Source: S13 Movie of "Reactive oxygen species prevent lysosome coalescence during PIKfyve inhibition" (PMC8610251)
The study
The authors treat cultured cells with agents that raise reactive oxygen species, with or without blocking the lipid kinase PIKfyve, and examine lysosome size, number and movement, as well as the cytoskeleton.

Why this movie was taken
It belongs to a set of live recordings of human RPE (retinal pigment epithelium) cells given different treatments, used to measure lysosome speed, track length and displacement. This cell was treated with 10 µM nocodazole, a drug used to depolymerize microtubules, for 60 min. No PIKfyve inhibitor is mentioned. Lysosomes (here including late endosomes and endolysosomes) were pre-loaded with Lucifer yellow, a fluorescent fluid-phase dye, shown in grey. Single panel, one confocal plane at mid-cell, one frame every 8 s for about 6 min; the printed clock runs from 0:00 to 5:47. Scale bar 10 µm. Thin white lines are drawn over the image; they are probably tracks from the Imaris tracking software, but the caption does not explain them.

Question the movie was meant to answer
How, if at all, do lysosomes move in an RPE cell treated with this dose of nocodazole?

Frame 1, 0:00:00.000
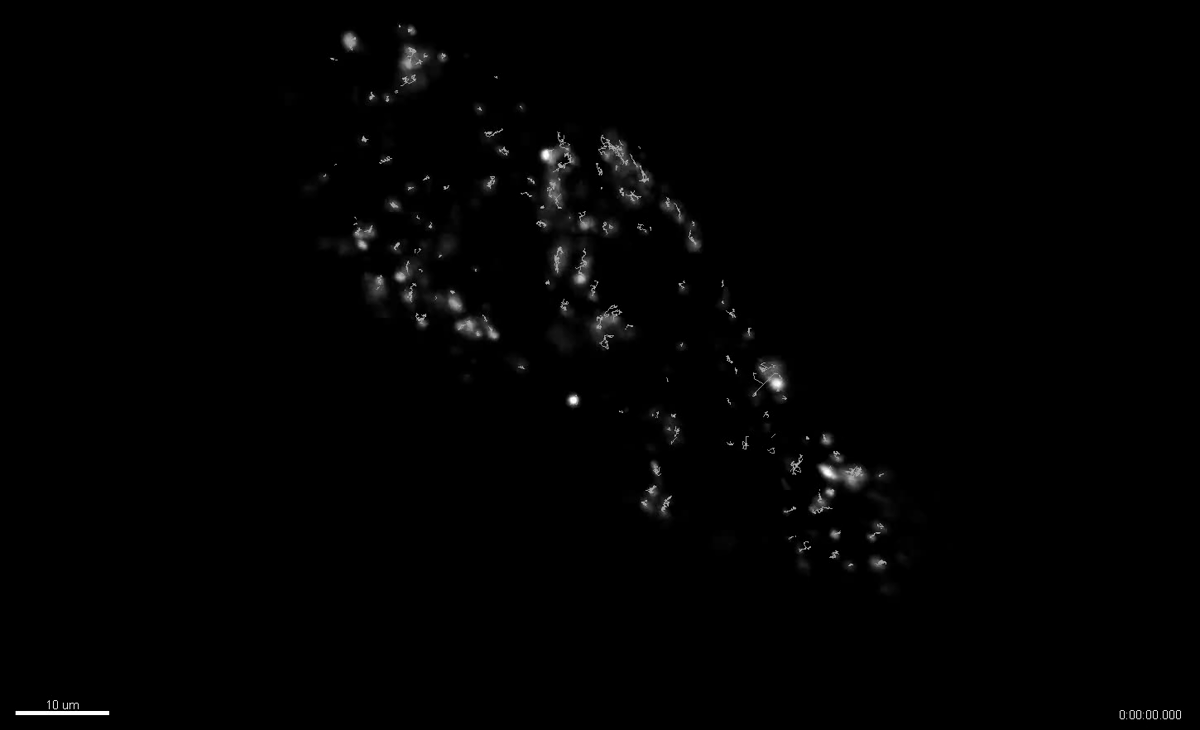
The system is the lysosome population of one RPE cell, including late endosomes and endolysosomes. The cell took up Lucifer yellow from the medium by fluid-phase endocytosis and passed it along to these degradative compartments, so the dye reports their lumens; the cytoplasm, nucleus and cytoskeleton are unlabelled. In other mammalian cells, kinesins (often recruited through BORC and Arl8) carry lysosomes outward along microtubules and dynein carries them inward. Long, straight runs alternate with pauses and local jiggling. Nocodazole binds tubulin and prevents its assembly, so the movie asks what motion remains when those tracks should be largely lost.

After 60 min of drug, the lysosomes are dispersed along the elongated cell as single puncta and loose clusters, with no single compact central cluster. That fits weakened dynein-driven gathering, but there is no untreated cell or microtubule label here to confirm it. One still frame cannot show movement, but the lines are already drawn at time zero, so they probably summarise the whole recording. Most are tangled and span only about 1–2 µm, which predicts confined wandering. One straighter segment beside a bright lysosome toward one end of the cell could be a run on a surviving microtubule or a tracking mislink.

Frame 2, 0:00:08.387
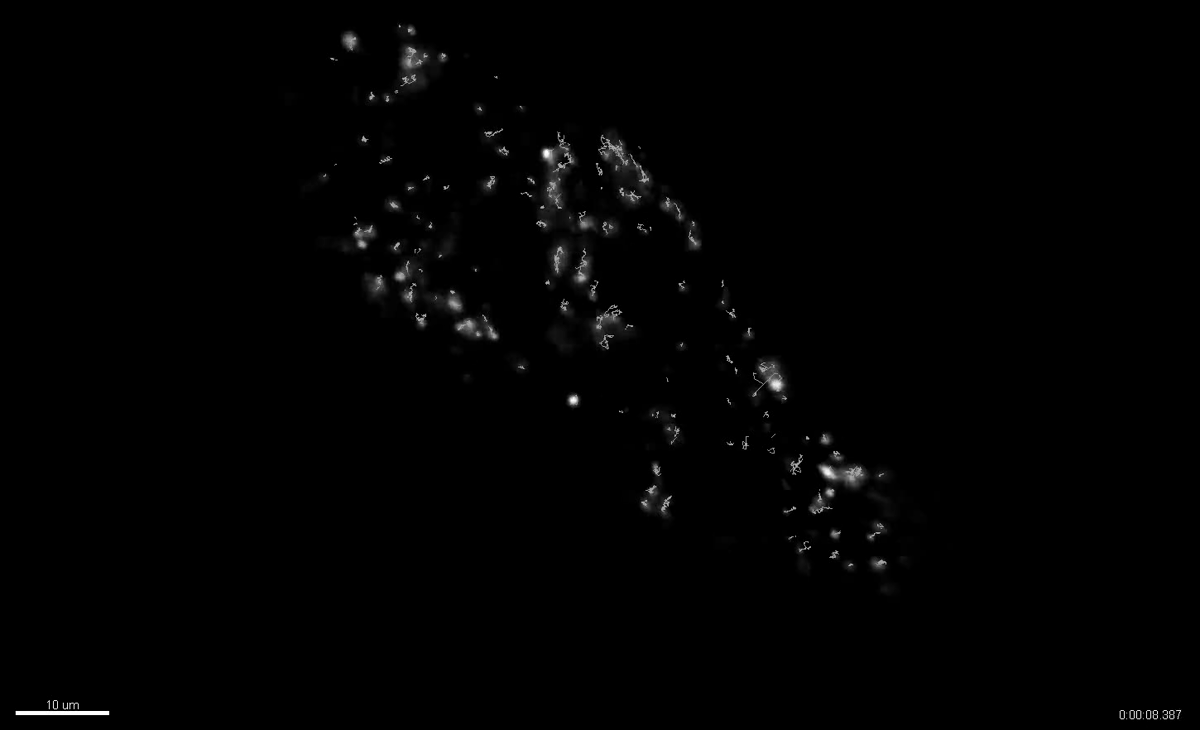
Over these 8 s the lysosomes essentially hold their positions. The bright single lysosomes and the looser clusters keep their arrangement, with shifts of no more than a few tenths of a micrometre, and none clearly makes a directed run. In other mammalian cells, kinesin or dynein moving at about 0.5–1 µm/s could carry a lysosome several micrometres in this time. The stillness therefore fits organelles that have lost usable tracks, probably held by crowded cytoplasm, actin or contacts with other organelles and jostled only locally. It is weak evidence so far, because lysosomes in untreated cells also pause, and a short out-and-back trip between frames would be missed.

The bright lysosome beside the straighter line has not travelled along it, so that segment remains unexplained. The lines themselves are unchanged, which supports reading them as a summary of the whole recording rather than motion up to this moment.

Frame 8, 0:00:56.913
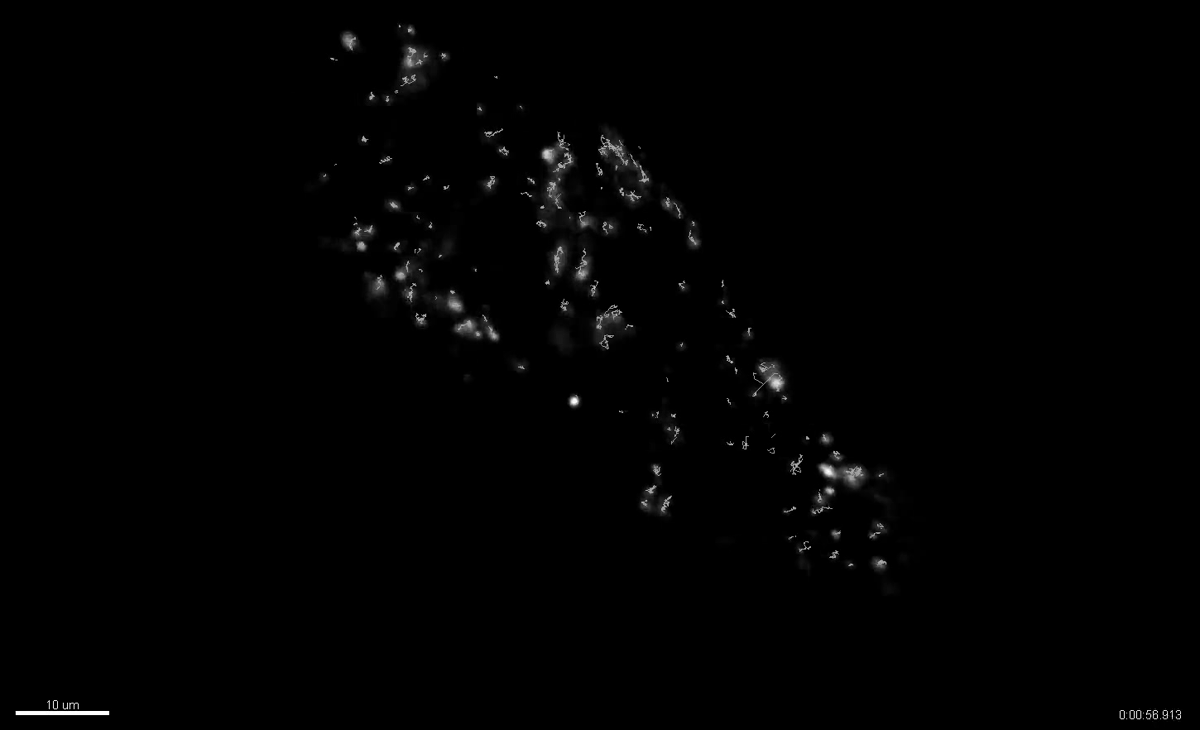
The lysosomes remain confined for a further 49 s, which strengthens the case that this cell has lost most long-range transport. The same single lysosomes and clusters can be followed throughout. Most shift by no more than a few tenths of a micrometre, with no net drift toward the cell centre or either end. The largest clear movement is in the central cluster, where a bright lysosome creeps about 0.4–0.5 µm toward a dimmer neighbour, at roughly 10 nm/s. A pause in normal traffic could explain 8 s of stillness, but is a less likely explanation when nearly the whole population stays put for almost a minute. Depolymerized microtubules would produce this by leaving kinesin and dynein without tracks, though the microtubules themselves are not visible here.

Some motion persists: neighbours within clusters rearrange slightly, probably through thermal jostling and actin-driven stirring of the cytoplasm. The Lucifer yellow signal falls by roughly a tenth in most parts of the cell, so bleaching or a small common focus change explains it better than dye loss or fusion of particular lysosomes. The lysosome beside the straight segment still has not run along it.

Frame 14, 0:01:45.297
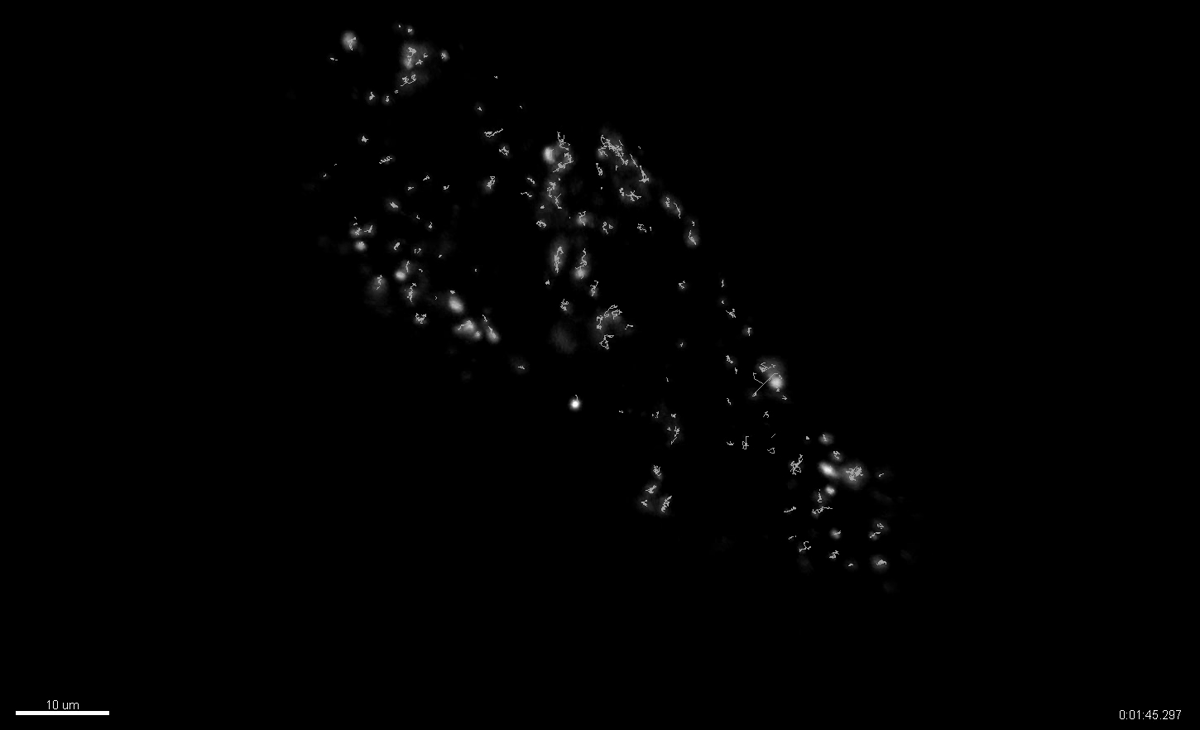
The lysosomes stay caged for another 48 s, so confinement now looks like a sustained state of this cell and not a shared pause. Single lysosomes and clusters keep their places, and no lysosome visibly crosses the cytoplasm.

The isolated bright lysosome near the cell's middle shows the clearest movement: it creeps about 0.3–0.4 µm in one direction, exposing a short piece of the line drawn over it. That averages about 7 nm/s, roughly a hundredfold slower than a typical kinesin or dynein run in other cells. Several other parts of the cell shift by about 0.1–0.2 µm the opposite way, so drift of the whole cell does not explain the creep. Local cytoplasmic flow or actin-based pulling would explain it better than sustained motor transport, though a motor stalling repeatedly on a microtubule remnant is possible.

A diffuse patch near the central clusters becomes slightly more visible, probably lysosomes shifting toward the focal plane, so vertical motion is partly hidden. The lysosome beside the straight segment still makes no run.

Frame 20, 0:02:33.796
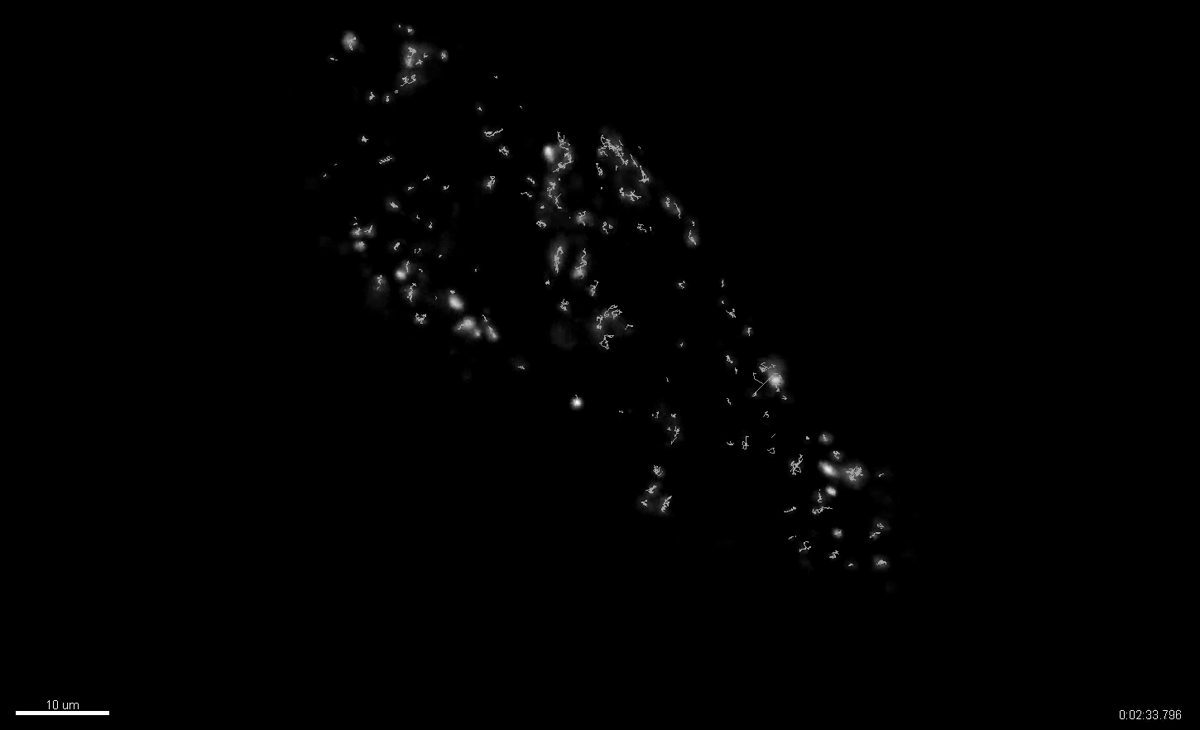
The lysosomes stay confined for another 48 s, but the isolated bright one near the cell's middle has turned round. It advances a little further until about 2:01, then comes back about 0.2 µm while also moving about 0.2 µm sideways, so it follows a curve and has not fully retraced its path. This weakens my earlier suggestion of steady flow: a small excursion that bends back fits an organelle rattling in a cytoplasmic cage or on an elastic tether, or local flow that changes direction.

Several bright lysosomes in the middle of the cell and along one flank shift a similar distance in roughly the same direction, while those clustered at the ends show little of this. That hints at local cytoplasmic deformation, perhaps driven by actomyosin, although shifts this small are near the limit of what can be read here. Independent motor runs would be expected to carry neighbours farther and in different directions.

The diffuse patch beside the central clusters dims again, consistent with focus changes. No lysosome travels along the straight segment.

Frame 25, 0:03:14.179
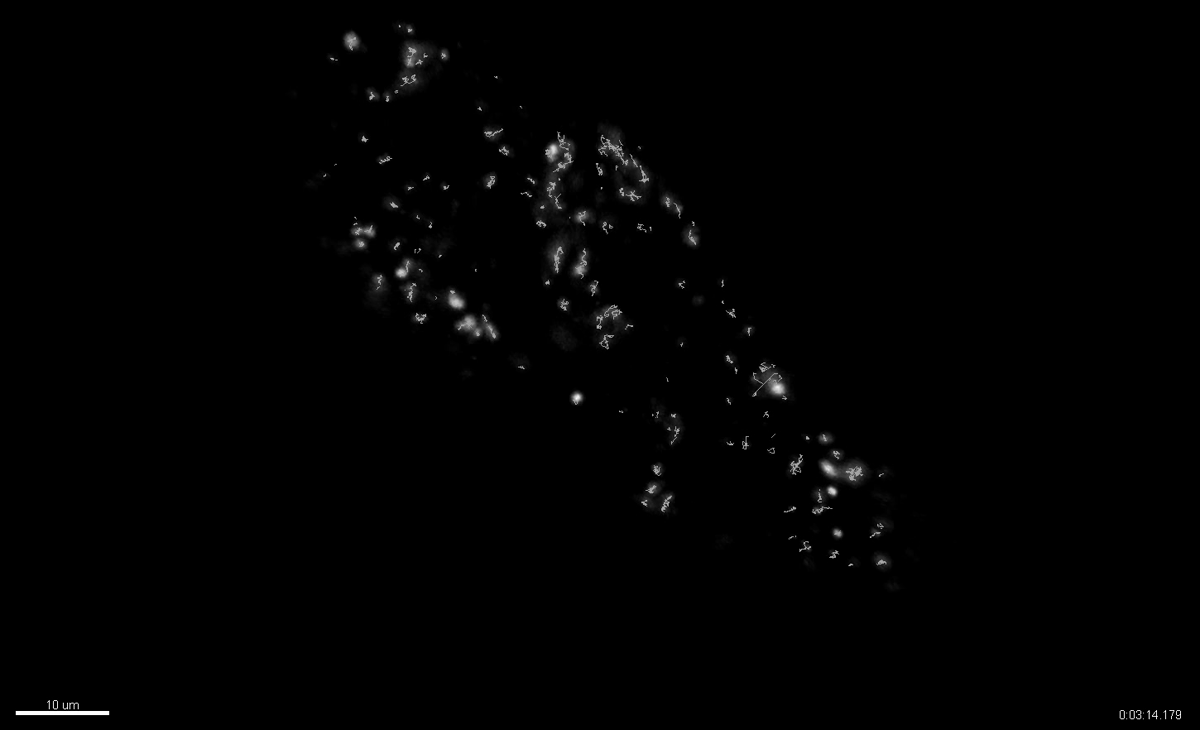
Most lysosomes remain caged for another 40 s, but the bright one beside the straight segment makes the first clear jump in these notes. It holds its place until about 3:06, then by 3:14 lies roughly 0.9 µm closer to the nearby end of the cell. That is about 0.1 µm/s, fast enough for a short motor-driven step on a microtubule remnant, though release from a tether or an actin-based push would also fit. The compressed movie refreshes its whole image at 3:14, so part of the move may be slightly older. The haze around its old position changes at the same time and a blurred lobe shows on the other side, so an exchange of lysosomes cannot be excluded. The move runs across the straight segment, not along it, which leaves that line unexplained.

The isolated lysosome near the cell's middle keeps moving the way it turned, by about 0.5–0.6 µm, and passes its starting position. Most of the cell shifts the same way by about 0.1–0.3 µm, so local flow or deformation of the cytoplasm now explains this creep better than independent rattling. A bright lysosome in the upper of the central clusters slides about 0.4 µm to one side. Occasional jumps therefore seem possible here, while sustained transport is still not seen.

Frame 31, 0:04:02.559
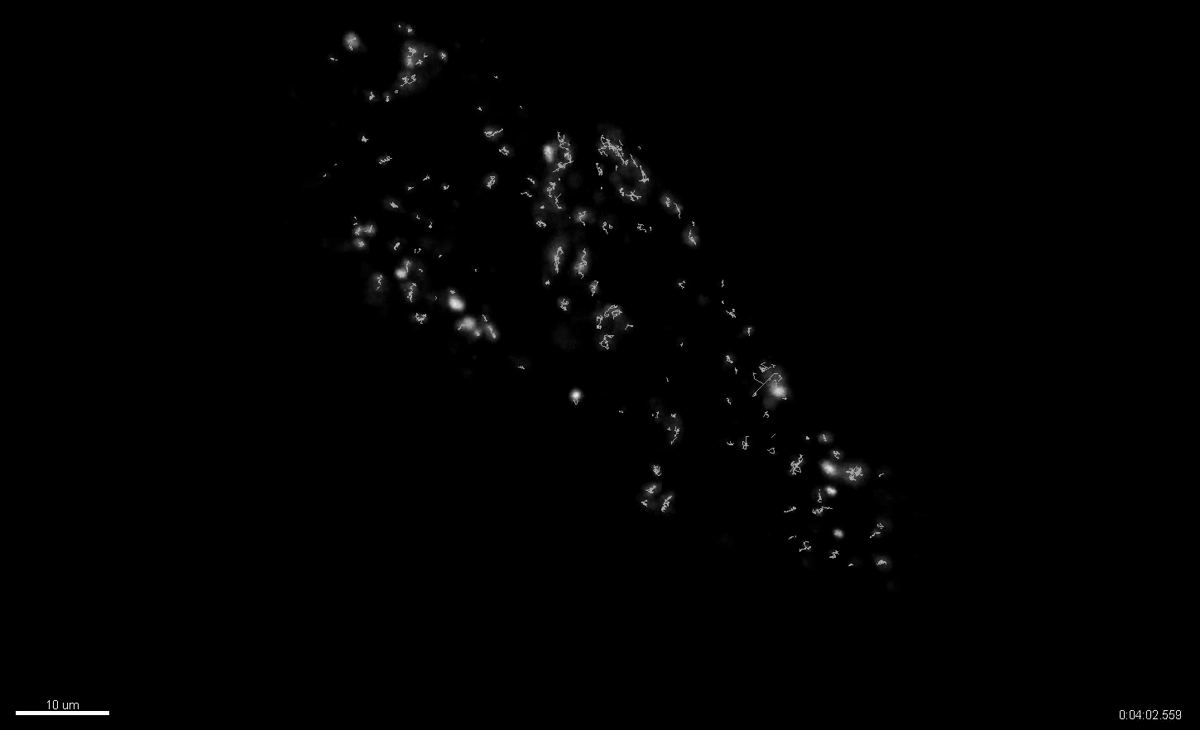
The jumped lysosome now stays near its new site, shifting only another 0.3 µm or so over 48 s. It has neither returned nor started a run, which looks more like one brief displacement followed by renewed caging than the start of motor transport. The haze around it is less quiet: a blurred patch lies beyond the old site at 3:38 and another on the far side of the bright lysosome at 4:02. If these are one out-of-focus lysosome, it has crossed 4–5 µm in 24 s, at about 0.2 µm/s, faster than anything in focus. They may instead be different lysosomes entering and leaving the plane, and then the apparent jump could also be an exchange of organelles.

The isolated lysosome near the cell's middle creeps another 0.2–0.3 µm in the same direction and stops by about 3:46. Since turning at about 2:01 it has covered almost 1 µm, at roughly 10 nm/s, so slow local flow or deformation fits better than simple rattling. The bright lysosome in the upper of the central clusters slides back about 0.5 µm, undoing its previous sideways shift, as a tethered organelle would. Both speeds are well below typical motor runs elsewhere. Most of the rest of the population holds its places.

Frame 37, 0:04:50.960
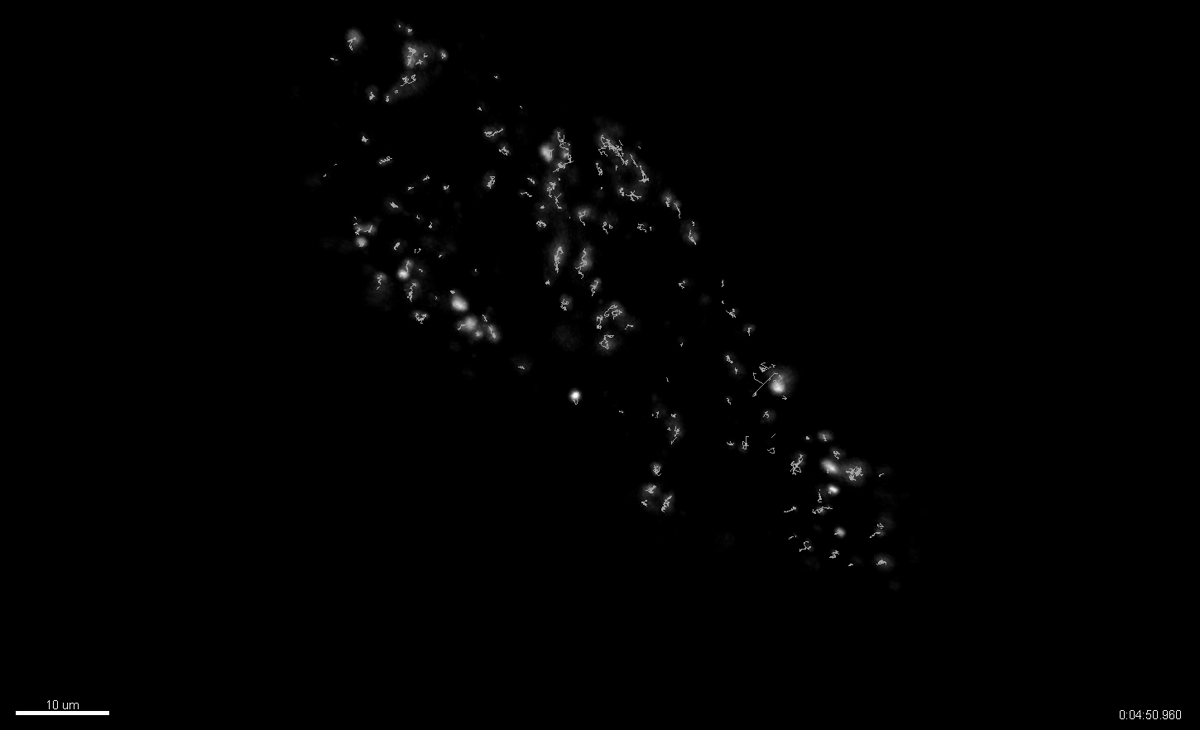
Most lysosomes stay confined for another 48 s, but a blurred one probably makes a fast hop. By 4:11 the haze on the far side of the lysosome that seemed to jump is gone, and a similar dim spot sits about 1.9 µm farther off, where there was almost none before, and remains there. If it is the same organelle it moved at about 0.24 µm/s, within reach of a slow motor step on a surviving microtubule, though a briefly untethered lysosome could also diffuse that far and a second one could have come into focus.

The bright lysosome itself moves about 0.4–0.5 µm back toward its old site, which suits a tether or cage. The isolated lysosome near the cell's middle stays within about 0.1 µm of its last position. The bright one in the upper cluster slides another 0.3–0.4 µm the same way before settling, and the one lower in the central clusters creeps on by about 0.5 µm. Lysosomes along one flank, at both ends and in part of the middle shift about 0.15–0.35 µm in similar directions, mostly after 4:26, but the isolated one does not share this. Uneven cytoplasmic deformation, perhaps actomyosin-driven, would explain that better than whole-field drift. No in-focus lysosome makes a long run or follows the straight segment.

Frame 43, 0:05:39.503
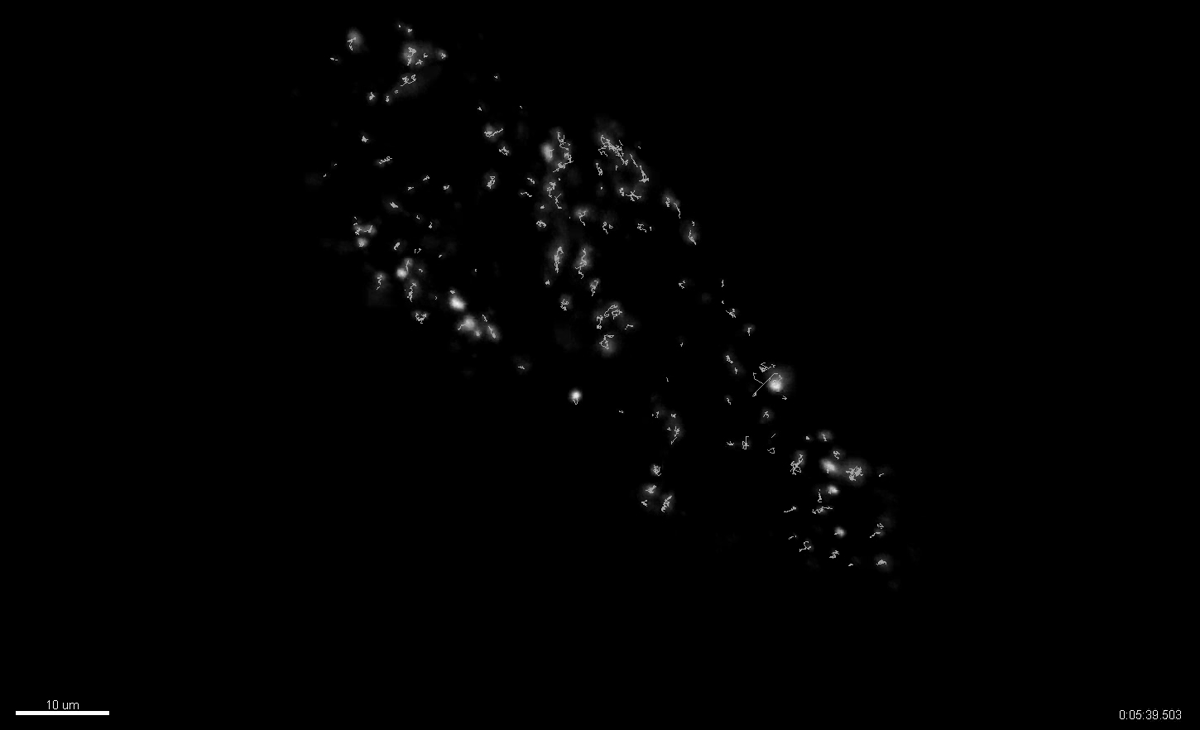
The lysosomes remain caged for another 49 s, so with only 8 s of recording left, confinement has lasted almost the whole movie for those in focus. The isolated lysosome near the cell's middle again stays within about 0.1–0.2 µm of its place, which favours settling into a cage over continued flow. The lysosome that seemed to jump creeps another 0.3 µm or so and is now within about 0.2 µm of where it began at 0:00. So complete a return suits an elastic tether or a cage better than a motor step, provided it is the same organelle. A bright one on the opposite flank shifts about 0.2–0.3 µm, partly undoing its previous move. These speeds, below 0.01 µm/s, suit slow cytoplasmic deformation or a loose tether better than motor runs. The dim lysosome at its new spot also stays put.

No followed lysosome has run along the straight segment, so that line may record a blurred neighbour or a tracking mislink, and a surviving microtubule is not excluded. The cell behaves as expected if kinesin and dynein have lost most of their tracks, leaving slow local movement and, at most, rare short hops. Without a microtubule label or an untreated cell here, that cause remains inferred.

